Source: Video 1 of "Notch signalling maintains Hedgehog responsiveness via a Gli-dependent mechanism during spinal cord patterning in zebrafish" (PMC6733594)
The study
The authors use photoconvertible reporters in living zebrafish embryos to follow when and where cells respond to Hedgehog (Hh) and Notch signalling during spinal cord development, and test how the two pathways interact.

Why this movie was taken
It illustrates the reporter method. The embryo carries ptc2:Kaede, a reporter of Hh response (ptc2 is an Hh target gene). Kaede is made as a green-fluorescent protein and turned permanently red by 405 nm light. Red therefore marks Kaede made before conversion; green in the converted region marks Kaede made afterwards; overlap looks yellow. The embryo was converted at 28 hours post-fertilisation, then imaged by time-lapse for 18 h; no drug treatment is mentioned. Single panel, apparently a side view of the trunk. Vertical line: boundary at the start between the converted (left, red) and unconverted (right, green) regions. Bracket: extent of the spinal cord. The printed clock (hours:minutes) runs from 00:00 to 17:50, apparently 10 min per step. Scale bar 20 µm.

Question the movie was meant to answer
How do the green and red Kaede signals behave over time after conversion, and where?

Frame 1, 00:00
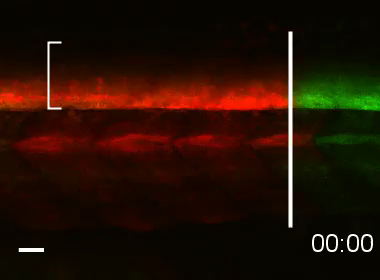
Cells of the ventral spinal cord are reading Hedgehog, which in vertebrate embryos comes from the floor plate and the underlying notochord. Ligand binding to Patched receptors releases Smoothened, and Gli factors then switch on targets including ptc2, itself a receptor that restrains the pathway. Because Kaede outlasts the signalling that produced it, reporter brightness alone records accumulated past response. Conversion at 28 hours resets the record: converted Kaede marks earlier synthesis, and any new unconverted Kaede in that region will show that the reporter is still being made.

At time zero, the converted cord carries mostly converted protein, strongest ventrally and fading dorsally, as expected for cells graded by distance from the Hedgehog source. A slight mixed signal along parts of the ventral edge could be incomplete conversion or early new synthesis. Beyond the boundary, cord cells hold unconverted Kaede with a similar ventral bias, an internal reference.

In the myotomes, spindle-shaped signals repeat once per segment near the level of the horizontal myoseptum, probably Hedgehog-responsive muscle fibres. Converted Kaede crosses the line there but stops near the next segment border, probably because it diffuses along fibres that straddled the illuminated edge.

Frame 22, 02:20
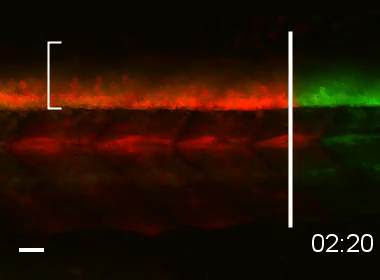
Ventral spinal cord cells are still responding to Hedgehog after 28 hours and are slowly refilling with new Kaede. Over 2 h 20 min the converted cord shifts gradually from mostly converted protein towards a mixture, along the ventral band and in a faint haze above it. The gradual rise fits the time needed for transcription, translation and chromophore maturation. It also favours new synthesis over incomplete conversion for the added signal, although not for the mixture already present at time zero.

A few rounded cells higher in the cord still look mainly converted. They may be cells that responded earlier and have since reduced signalling, perhaps differentiating neurons, but the overlapping haze makes this uncertain.

The segmental muscle fibres keep their converted Kaede with almost no detectable new protein, so their ptc2 reporter is probably much less active now. Their persistent signal confirms that Kaede is long-lived and argues against general bleaching of converted protein as the cause of the cord's shift.

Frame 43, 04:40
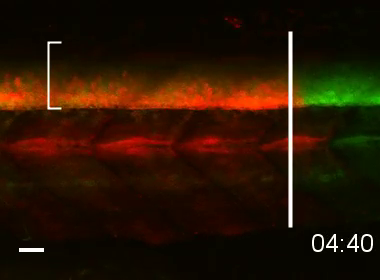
Ventral spinal cord cells are still making Kaede, so their Hedgehog response continues, and they add it about as fast as before. Between 02:20 and 04:40 new Kaede in the converted ventral band rises from about a third to nearly half of the signal beyond the boundary, and the haze above it strengthens too. The mixture still looks only modestly changed because abundant, nearly steady converted Kaede dominates the pool.

Rounded, mainly converted cells still project above the band and look somewhat more distinct. This fits cells that have reduced their response and are perhaps differentiating, but a small change in focal depth could also reveal them. Muscle fibres show no clear new Kaede. Below the horizontal myoseptum a faint row of unconverted signal strengthens, matching a row beyond the boundary, so cells there are probably still making reporter too.

The cord's conversion border and the neighbouring myotome border both move several micrometres past the reference line, while segments farther from it stay nearly in place. The trunk is therefore probably lengthening or straightening, carrying labelled cells along. Above the cord, by contrast, a small speckled body first seen at the boundary near 03:20 travels about 55 µm into the converted side, probably a crawling cell.

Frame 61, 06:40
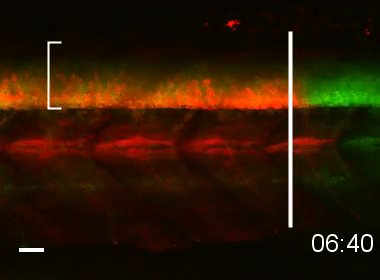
Ventral spinal cord cells keep adding new Kaede to their old stock, so their Hedgehog response continues nearly seven hours after conversion. The converted band drifts a little further towards a mixture, and the unconverted haze above it strengthens slightly. Cord far from the boundary looks more mixed than cord beside it, which could reflect different synthesis rates or simply different starting stocks or imaging depth.

Several mainly converted cells stand out above the band, and one upright group persists from about 05:40. They are probably making little new reporter, as expected if they are differentiating, but a changing focal depth remains possible. Muscle fibres still show no clear new Kaede.

A fine process carrying converted Kaede emerges in the ventral myotome just past the reference line. It is traceable part-way by about 05:30 and to a bulb-like tip by 06:10 to 06:40. This is probably a motor axon; growth, converted protein filling an existing axon, or improving focus could each produce it.

The nearest myotome border moves another 7 µm past the line and distant ones much less, which supports local lengthening or straightening. The cord's conversion border stays sharp, so cells are not mixing extensively along the axis. The speckled body above the cord crawls about 38 µm farther from the boundary, then nearly back.

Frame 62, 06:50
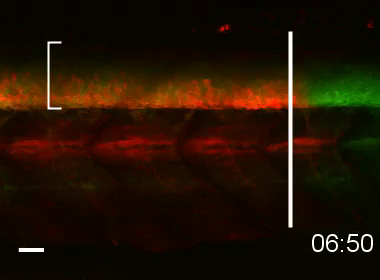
The cord and muscle show no clear biological change in these ten minutes. Signal drops abruptly and together in the converted cord, the unconverted cord beyond the boundary and the muscle fibres. Kaede is long-lived, and these tissues differ in Hedgehog response, so they would not all lose protein at once. A shift in focus or acquisition is the likelier cause, and brightness before and after this step should not be compared directly as a measure of signalling.

The tissue pattern survives the dimming. Ventral cord cells still hold a mixture of old and new Kaede, with converted protein dominating beside the boundary, while muscle fibres show no clear new protein. The upright group of mainly converted cells also stays in place, which strengthens the case that it is a real set of cells probably making little new reporter, although its differentiation remains a guess.

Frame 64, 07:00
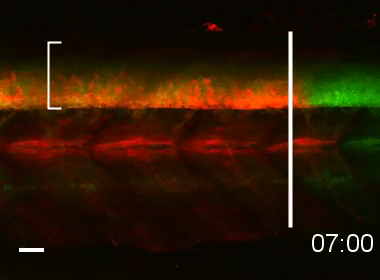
The cord and muscle show no clear change in Hedgehog response over these ten minutes; what returns is signal lost in the previous step. Converted Kaede brightens again in ventral cord cells and muscle fibres, and unconverted Kaede brightens in the cord beyond the boundary. Cells cannot make new converted protein without another violet exposure, so its return cannot be synthesis. This supports the earlier view that the 06:50 dimming was a focus or acquisition change, not protein loss.

The stronger mixed signal along the ventral cord therefore should not be read as a burst of ptc2 reporter production, since Kaede synthesis and maturation have so far raised it only gradually. The tissue differences persist: ventral cord cells hold old and new Kaede, the upright group still looks mainly converted, and muscle fibres show no clear new protein. The cord's conversion border also stays in place, so there is no sign of cells mixing along the axis over this interval.

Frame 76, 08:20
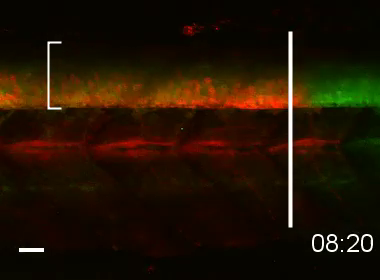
Ventral spinal cord cells are still adding new Kaede to their older stock, so their Hedgehog response probably continues past eight hours. Up to 08:10 the converted cord drifts only slightly further towards a mixture, most clearly in the ventral band away from the boundary; cells beside the boundary stay dominated by converted protein. At 08:20 the cord on both sides and the muscle fibres dim together in one step, as at 06:50, so this is probably another focus or acquisition change, not lost signalling.

The mainly converted cells, including the upright group, keep their places and contrast with the mixed tissue around them. Their persistence strengthens the case for cells making little new reporter, although differentiation remains unproven. Muscle fibres still show no clear new Kaede.

The cord's conversion border holds nearly still, whereas a small bright body above the cord travels roughly 18 µm away from the boundary, changing shape. It may be a motile cell, but its identity is unclear.

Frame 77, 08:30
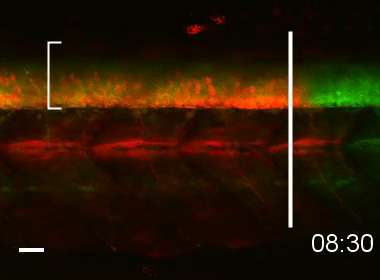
The cord and muscle show no clear change in Hedgehog response over these ten minutes. Converted Kaede brightens again in ventral cord cells and muscle fibres, along with unconverted Kaede beyond the boundary. Because converted protein cannot be remade without violet light, this supports the 08:20 dimming being a focus or acquisition change.

With the signal back, fine processes carrying mainly converted Kaede are clear through the ventral myotomes, about one per segment. One lines up with a faint strand leaving the ventral cord at mid-segment. They are probably motor axons, because intersegmental vessels would follow the segment borders. The process just past the reference line has been traceable to its tip since about 06:40, so this step restores the view and does not show new growth. In vertebrates, motor neurons arise from Hedgehog-responsive progenitors, so they could inherit Kaede and then stop making it. This modestly strengthens the idea that the mainly converted cord cells, including the persistent upright group, are differentiating neurons, although no process can be traced to a particular cell body.

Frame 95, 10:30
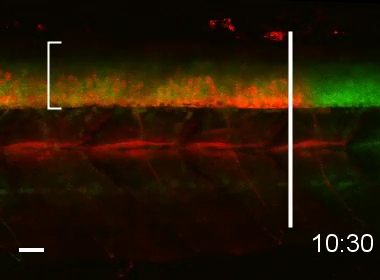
Ventral spinal cord cells probably keep responding to Hedgehog past ten hours, because new Kaede still mixes with the old stock and the converted cord shifts only slightly further towards a mixture. The old stock itself starts to fade: converted Kaede falls by roughly 5% in the ventral cord and similarly in muscle fibres, while the unconverted cord does not fade. Slow turnover or bleaching of converted protein could cause this. Above the band, mainly converted cells, including the upright group, persist and now border a small patch with little converted signal.

Faint strands leaving the ventral cord at mid-segment become clearer from about 09:30. By 10:30 they recur once per segment and line up across the horizontal myoseptum with the processes in the ventral myotomes. This strengthens their reading as motor nerves, and their Kaede as protein carried out from cord neurons. Better focus could explain the added clarity, so outgrowth is not shown.

Muscle fibres still show no clear new Kaede. Above the cord, several bright bodies change shape and position, which supports motile cells, perhaps macrophages or pigment cells.

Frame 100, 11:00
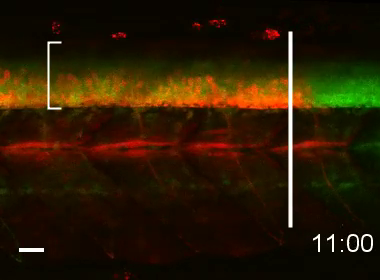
Ventral spinal cord cells show no clear change in Hedgehog response over this half hour. The converted cord looks marginally more mixed, but the unconverted cord beyond the boundary also brightens slightly, so a small focus change could explain it as well as new Kaede synthesis.

One slender, mainly converted profile in the upright group keeps its shape and tapers ventrally toward a mid-segment nerve strand below the cord. That is the arrangement expected of a motor neuron sending its axon out, but the link across the cord's edge cannot be traced. Muscle fibres still show no clear new Kaede.

Above the cord, speckled bodies change position and shape within 10 to 20 minutes: two become prominent away from the boundary, and another spreads, then separates into two patches. They are probably motile cells with granular contents. Their signal may be autofluorescence or engulfed material, so it should not be read as Hedgehog response.

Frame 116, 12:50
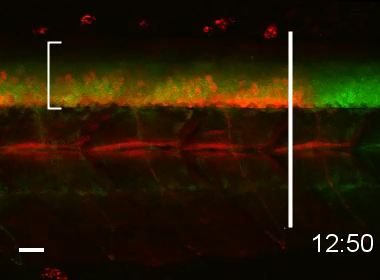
Ventral spinal cord cells show no clear shift in Hedgehog response over these nearly two hours, as their large old stock changes slowly. The cord dims slightly by 12:50 on both sides of the boundary while single cells sharpen, so focus probably shifted. This view separates rounded and upright cells holding mainly converted Kaede from a mixed background; their stable positions fit post-mitotic neurons that make little new reporter.

The mid-segment nerve strands persist. Between cord and horizontal myoseptum they carry mixed Kaede, whereas their ventral branches look mainly converted. Hedgehog-responsive cells lining the proximal nerve could explain this, as could axons still receiving some new protein. Small mixed bodies just below the cord, near segment borders, are possibly sclerotome-derived cells. Muscle fibres still show no clear new protein.

Above the cord, the speckled bodies stretch into strings around 11:50 to 12:10, then are rounder by 12:50, behaviour typical of crawling cells such as macrophages.

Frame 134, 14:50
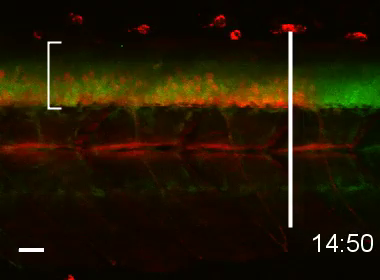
Ventral spinal cord cells seem to be slowly shifting their reporter pool towards newer Kaede, mainly because the old protein is fading. Up to 14:30, converted Kaede falls in the ventral band and by a similar fraction, roughly 6%, in muscle fibres, while the unconverted cord stays bright and new Kaede in the ventral band hardly rises. The loss is therefore not specific to cells with ongoing Hedgehog response; slow turnover or bleaching of converted protein fits better. Steady new Kaede still allows synthesis that balances loss. Part of the fall at 14:50 is shared by the unconverted cord, so it is probably focus. Mainly converted cells keep their places, muscle fibres show no clear new Kaede, and the cord's conversion border holds.

The speckled bodies above the cord keep crawling: one slips beneath its neighbour and moves about 20 µm towards the boundary, and another stretches out over the line. A third enters from the unconverted side around 13:20 to 13:50. Its bright signal there would not come from local conversion, which favours autofluorescence, although a cell that had earlier left the converted region cannot be excluded.

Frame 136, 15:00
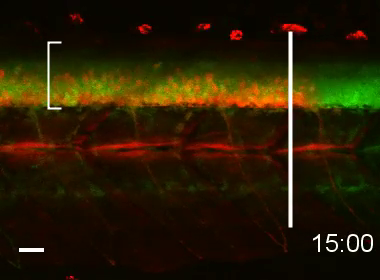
The cord and muscle show no clear change in Hedgehog response over these ten minutes. Converted Kaede brightens together in ventral cord cells, muscle fibres and nerve strands, and unconverted Kaede brightens beyond the boundary, which supports the 14:50 dimming being largely optical. The slow shift in the reporter pool therefore cannot be judged from this step. Mainly converted cells stay in place among mixed tissue, and muscle fibres still show no clear new protein.

The segmental nerve strands are easier to follow into the ventral trunk, where several end in small bright tips. These tips were already faintly visible and have not moved measurably, so no axon outgrowth is shown. Mixed strands also lie near some segment borders, consistent with the suggested sclerotome-derived cells.

Above the cord, one speckled body moves roughly 13 µm away from the boundary, while neighbours draw in their trailing extensions and become more compact. Such rapid, individual shape changes again fit crawling cells, possibly macrophages.

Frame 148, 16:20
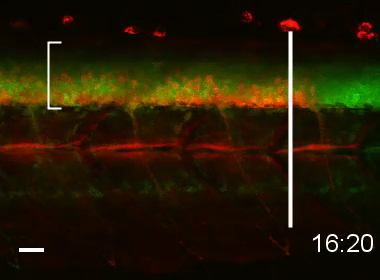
Ventral spinal cord cells show no resolvable change in Hedgehog response over these 80 minutes. The converted cord stays mixed, with old Kaede heaviest beside the boundary, and the slight fall by 16:20 also affects the unconverted cord and nerve strands, so it is probably optical. The upright, mainly converted cells stay put, and muscle fibres show no clear new Kaede.

The nerve just past the reference line is informative: it leaves the cord at the conversion border, beside unconverted cord, yet still carries converted Kaede along its length. Its axons probably received that protein from converted cell bodies, although tissue drift means the nerve itself may have been partly illuminated.

Above the cord, one speckled body travels about 35 µm away from the boundary, much of it between 15:10 and 15:30. Another stretches, then rounds up at the line, and one enters from the unconverted side to join a neighbour. This fits independently crawling cells, and a second arrival from that side adds to the case for autofluorescence.

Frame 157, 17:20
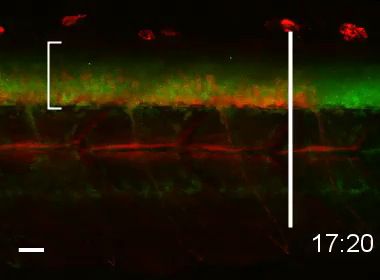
Ventral spinal cord cells show no resolvable change in Hedgehog response: up to 17:10, old and new Kaede stay mixed, with converted protein heaviest beside the boundary. At 17:20 the cord on both sides, the muscle fibres and the nerve strands dim in one step, so this is probably optical, as in the earlier dimmings, and not a signalling loss. The upright, mainly converted cells stay in place, and muscle fibres show no clear new protein.

Below the horizontal myoseptum, a row of small patches within the converted region persists with mainly unconverted Kaede. Its signal has built up there since the first hours, so constant autofluorescence is unlikely, and the same row continues beyond the boundary. In other ptc2:Kaede embryos, cells around the notochord, probably sclerotome-derived, respond to Hedgehog at 30 and 48 hpf (PMC6235400). These patches are probably such cells, although some could have arrived from outside the converted region.

Above the cord, the speckled cells keep crawling. Two neighbours on the unconverted side close their gap by 17:00 into one compact body, through contact or overlap. Another creeps roughly 15 µm towards the boundary and fades, probably leaving focus, while one extends a thin tail.

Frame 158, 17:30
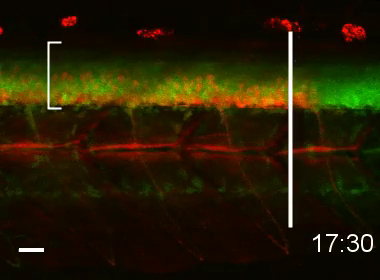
The cord and muscle show no clear change in Hedgehog response over these ten minutes. Converted Kaede brightens in ventral cord cells, muscle fibres and nerve strands, and unconverted Kaede brightens beyond the boundary, so the 17:20 dimming was largely optical.

With the signal back, the converted cord looks like a mosaic: upright and rounded cells rich in old Kaede stand among tissue with much more new Kaede, and old protein stays heaviest along the ventral edge. This fits neighbouring cells that differ in response history, some probably neurons that make little new reporter while others kept responding after conversion. Muscle fibres still show no clear new protein, and the nerve tips have not moved.

Above the cord, the speckled cells change shape quickly. One withdraws its thin tail and rounds up, two neighbouring bodies become a continuous string, and the one at the line spreads to nearly 30 µm, although refocusing may reveal part of this. These changes again fit crawling cells.

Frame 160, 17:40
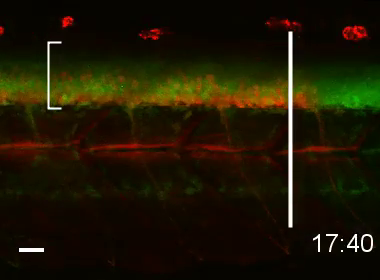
The cord and muscle show no clear change in Hedgehog response over these ten minutes. Ventral cord cells on both sides of the boundary, muscle fibres and ventral nerve branches dim together, as at 17:20, so this is probably optical and not protein loss. The speckled cells above the cord stay bright, which favours a shift in focus over a uniform drop in acquisition, unless their signal is saturated. The mosaic of old and new Kaede survives, with converted protein still heaviest beside the boundary and no clear new protein in muscle fibres.

The speckled cells keep remodelling. The one farthest into the converted side contracts from about 13 to 9 µm across, and its neighbour gathers its granules into a denser body. On the unconverted side, granules now ring signal-free spaces in the compact body. These spaces could be nuclei or vacuoles, as expected of granule-filled cells such as macrophages or pigment cells, though a changed focal plane may simply reveal them.

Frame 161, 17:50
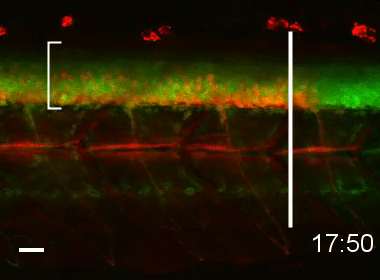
The cord and muscle show no clear change in Hedgehog response over these last ten minutes. Ventral cord cells, muscle fibres and nerve branches brighten together, including converted Kaede that cannot be remade, so the 17:40 dimming was largely optical.

At about 46 hours post-fertilisation, the cord holds two records. New Kaede nearly matches the level beyond the boundary in the middle of the labelled cord, but reaches only about two-thirds of it in the ventral band. Upright and rounded cells rich in old Kaede probably responded earlier and then made little more. This movie cannot say when each cell stopped, because stable old protein hides small additions. Muscle fibres end with old Kaede, dimmer than at its peak by a fraction like that in the cord, and no clear new protein, so the reporter's continued activity is tissue-specific.

In one segment a bright spot rich in converted Kaede sits on the nerve just below the cord. It could be a cell at the motor exit point, which glia cross at about 48 to 50 hpf (PMC7886336), but one frame cannot exclude refocusing.

Above the cord, the speckled cell on the unconverted side shifts about 7 µm away from the boundary, loses its ringed spaces and extends a tail. Another separates into two lobes, again fitting crawling cells.

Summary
Ventral cord cells respond to Hedgehog, which in vertebrates comes from the floor plate and notochord, by switching on targets including ptc2. Stable Kaede accumulates this response; conversion at 28 hours separates old reporter from new. At 00:00 the converted cord held mostly old Kaede, strongest ventrally. New Kaede built up fastest in the ventral band over the first seven hours, rose more slowly until about 12 hours, then nearly levelled off. Old Kaede stayed steady for about seven hours, then lost roughly a quarter of its signal in cord and muscle alike. By 17:50 the cord was a mosaic: mixed tissue alongside upright and rounded cells rich in old Kaede, probably neurons that make little new reporter. Old protein stayed heaviest near the boundary. Muscle fibres showed no clear new protein. Probable motor nerves became visible from about 05:30 to 06:40. The conversion border drifted with the trunk but stayed recognisable, so extensive mixing along the axis is unlikely. Abrupt dimmings shared by several tissues (06:50, 08:20, 14:50, 17:20, 17:40) reversed within ten minutes and were probably optical.

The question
Converted Kaede persists for nearly 18 hours, fading late, while new Kaede joins it in the ventral cord and in the tissue just above. By the end, new Kaede nearly matches the unconverted side in the middle of the labelled cord but reaches about two-thirds of it ventrally. The reporter was therefore still being made after 28 hours, so Hedgehog response probably continued in many cells. Some cells stay mainly old. In ptc1:Kaede embryos, Kolmer-Agduhr neurons likewise stop responding while neighbouring lateral floor plate cells continue (PMC3369957). The parallel late fading in muscle, without loss beyond the boundary, points to turnover or bleaching of converted protein. The movie answers where and roughly how the signals change, but only partly when cells respond: old protein hides small additions, focus varies, overlapping cells blur together, and earlier transcripts may contribute to early new signal.

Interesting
1. Mid-segment nerves contain mixed Kaede near the cord and a smaller share of new Kaede in their ventral branches (11:00–17:50). Motor axons could inherit old reporter while Hedgehog-responsive cells line the proximal nerve. Axon identity is fairly likely, the lining cells speculative. Motor-neuron and glial markers, with conversion of single cell bodies, would test both.

2. Below the horizontal myoseptum, a row of patches gains new Kaede from about 02:20 and is sharp by 17:50; the unconverted side has the row from the start, so response there is probably continuing, not late. Cells around the notochord, probably sclerotome-derived, respond in other ptc2:Kaede embryos (PMC6235400). Confidence is moderate. A sclerotome marker, lineage tracing, and a Smoothened inhibitor applied after conversion would help.

3. Granular cells above the cord crawl and change shape, the first from about 03:20, and some enter from the unconverted side. They may be macrophages or pigment cells; movement is certain, identity is not, and autofluorescence is likely. Imaging reporter-free siblings and using macrophage and pigment-cell markers would separate these options.

